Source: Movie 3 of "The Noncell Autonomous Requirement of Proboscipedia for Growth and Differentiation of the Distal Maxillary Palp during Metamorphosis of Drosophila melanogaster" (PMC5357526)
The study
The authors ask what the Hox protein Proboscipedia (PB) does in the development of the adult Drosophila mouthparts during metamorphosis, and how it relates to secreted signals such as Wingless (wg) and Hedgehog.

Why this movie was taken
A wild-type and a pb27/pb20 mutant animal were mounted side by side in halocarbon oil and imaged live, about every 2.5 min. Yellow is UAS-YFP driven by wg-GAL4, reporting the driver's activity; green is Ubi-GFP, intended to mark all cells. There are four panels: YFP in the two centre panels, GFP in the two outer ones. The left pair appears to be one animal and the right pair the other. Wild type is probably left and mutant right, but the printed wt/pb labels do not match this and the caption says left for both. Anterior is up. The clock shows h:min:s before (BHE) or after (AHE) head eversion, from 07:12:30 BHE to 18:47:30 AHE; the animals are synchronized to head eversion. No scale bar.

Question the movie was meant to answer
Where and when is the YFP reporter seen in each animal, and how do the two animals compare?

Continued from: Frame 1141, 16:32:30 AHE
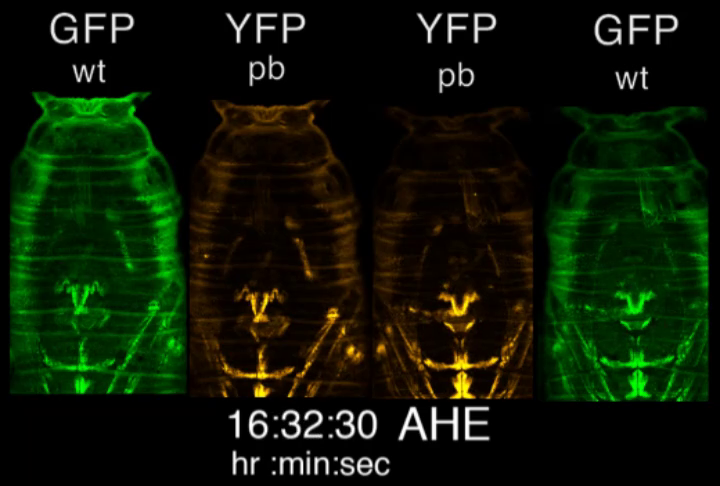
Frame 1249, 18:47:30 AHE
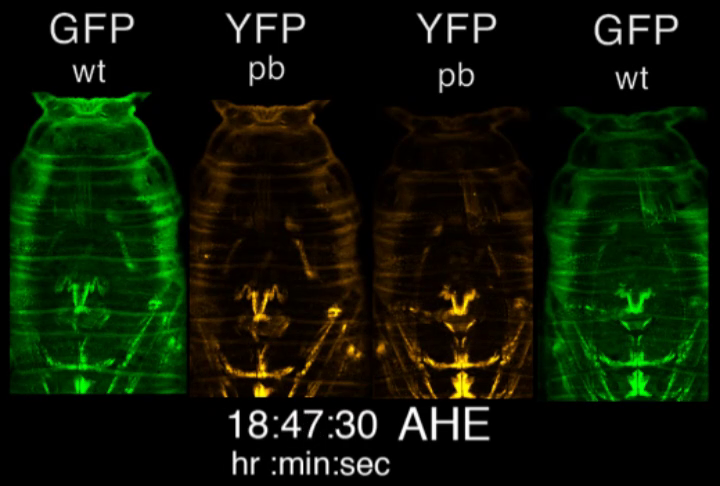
Both animals have nearly stopped changing shape, and what remains is fine folding of the mouthpart epithelium, with wg-GAL4 reporter signal maintained in the mouthparts and legs. In the left animal the forward arms stay hooked while the patch behind the central V becomes lopsided and more lobed, probably a sheet folding unevenly. In the right animal small labelled spots appear ahead of one cup arm from about 16:55, and that arm ends raised and curled, leaving the pair less symmetrical.

The right animal's beaded lateral process persists, faintly, with its decline levelling off after about 17:40, so the earlier loss was not the start of complete disappearance. It remains the clearest difference. The hh-GAL4 movie, with its panels in the same order, puts lateral processes in the animal labelled pb, which supports the right animal here being the mutant and the process being altered palp. A one-sided process without visible joints still does not establish palp-to-leg transformation.

Overall, the reporter follows broadly similar courses in both animals, with early differences largely explained by staging. An effect of pb on mouthpart shape is likely, but one animal each and a persistent reporter cannot prove altered wg activity.

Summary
These prepupae replace larval epidermis with adult appendages grown from imaginal discs, then evert the head by body movement. At 07:12:30 BHE, wg-GAL4 marks segmental larval bands and paired, presumed leg-disc domains. By about 05:25 the thoracic bands are retracting and breaking up while the abdominal bands persist. By 03:02:30 the presumed legs and wings have extended, and they then nearly pause. From about 01:30, first in the right animal, the thorax lengthens and creeps forward, and between 00:02:30 BHE and 00:02:30 AHE both heads evert. Muscle contraction and hemolymph pressure, known from other work, are the likely drivers. Labelled head domains appear too fast to be new expression, so they were probably hidden or folded. Fast unfolding ends by about 00:50 AHE, when a labelled process springs out beside the right animal's mouthparts. Until 18:47:30 AHE, the probable mouthpart epithelium slowly folds from a bar and crescent into a cup or V with hooked arms. Leg stripes narrow, fitting retraction from the pupal cuticle. Reporter signal persists in mouthparts and legs.

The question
The movie answers this partly. Reporter location and timing are clear: larval bands (07:12:30 BHE), presumed legs and wing margins (03:02:30 BHE), then presumed antennal or eye-margin and mouthpart domains after eversion (06:47:30 and 18:47:30 AHE). The animals follow similar courses, and staging explains most early differences. The clearest difference is the right animal's labelled lateral process, which swings out between 00:42:30 and 00:47:30 AHE, becomes a loop by 06:47:30 and faint beads by 18:47:30. The tissue behind its cup, possibly labial, is also only about half as wide as in the left animal at 10:02:30. In the study's hh-GAL4 movie, lateral processes appear only in the animal labelled pb, on the right as here. The right animal is therefore probably the mutant and the process altered palp tissue, in line with the known palp-to-leg change in pb nulls (PMC8580299). One animal each, conflicting labels, no labial marker and probable channel bleed-through prevent a firm conclusion. Stable YFP cannot time wg shutoff.

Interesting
1. The right animal breaks up its anterior ring about half an hour before the left, although both are aligned to head eversion. The interval between thoracic remodelling and eversion may therefore vary. The lead is fairly clear, its cause unknown. Time both events in many genotyped animals at controlled temperature.

2. Material in the left abdomen extends, withdraws and extends again in the last 45 minutes before eversion, probably viscera moved by body-wall contractions or peristalsis. The motion is clear, but its identity is uncertain because it shows in both channels; gut or salivary gland would fit. Label gut, salivary gland, fat body and muscle separately, and block muscle activity.

3. In both animals the larval arc near the hind-leg tips straightens and slips forward as the legs and wings extend past it, about 20 minutes earlier in the right. The appendages may bow the larval epidermis back until it slips free and recoils. The straightening is clear, the tension a guess. Track membrane-labelled larval cells at shorter intervals and cut the arc by laser to test tension.

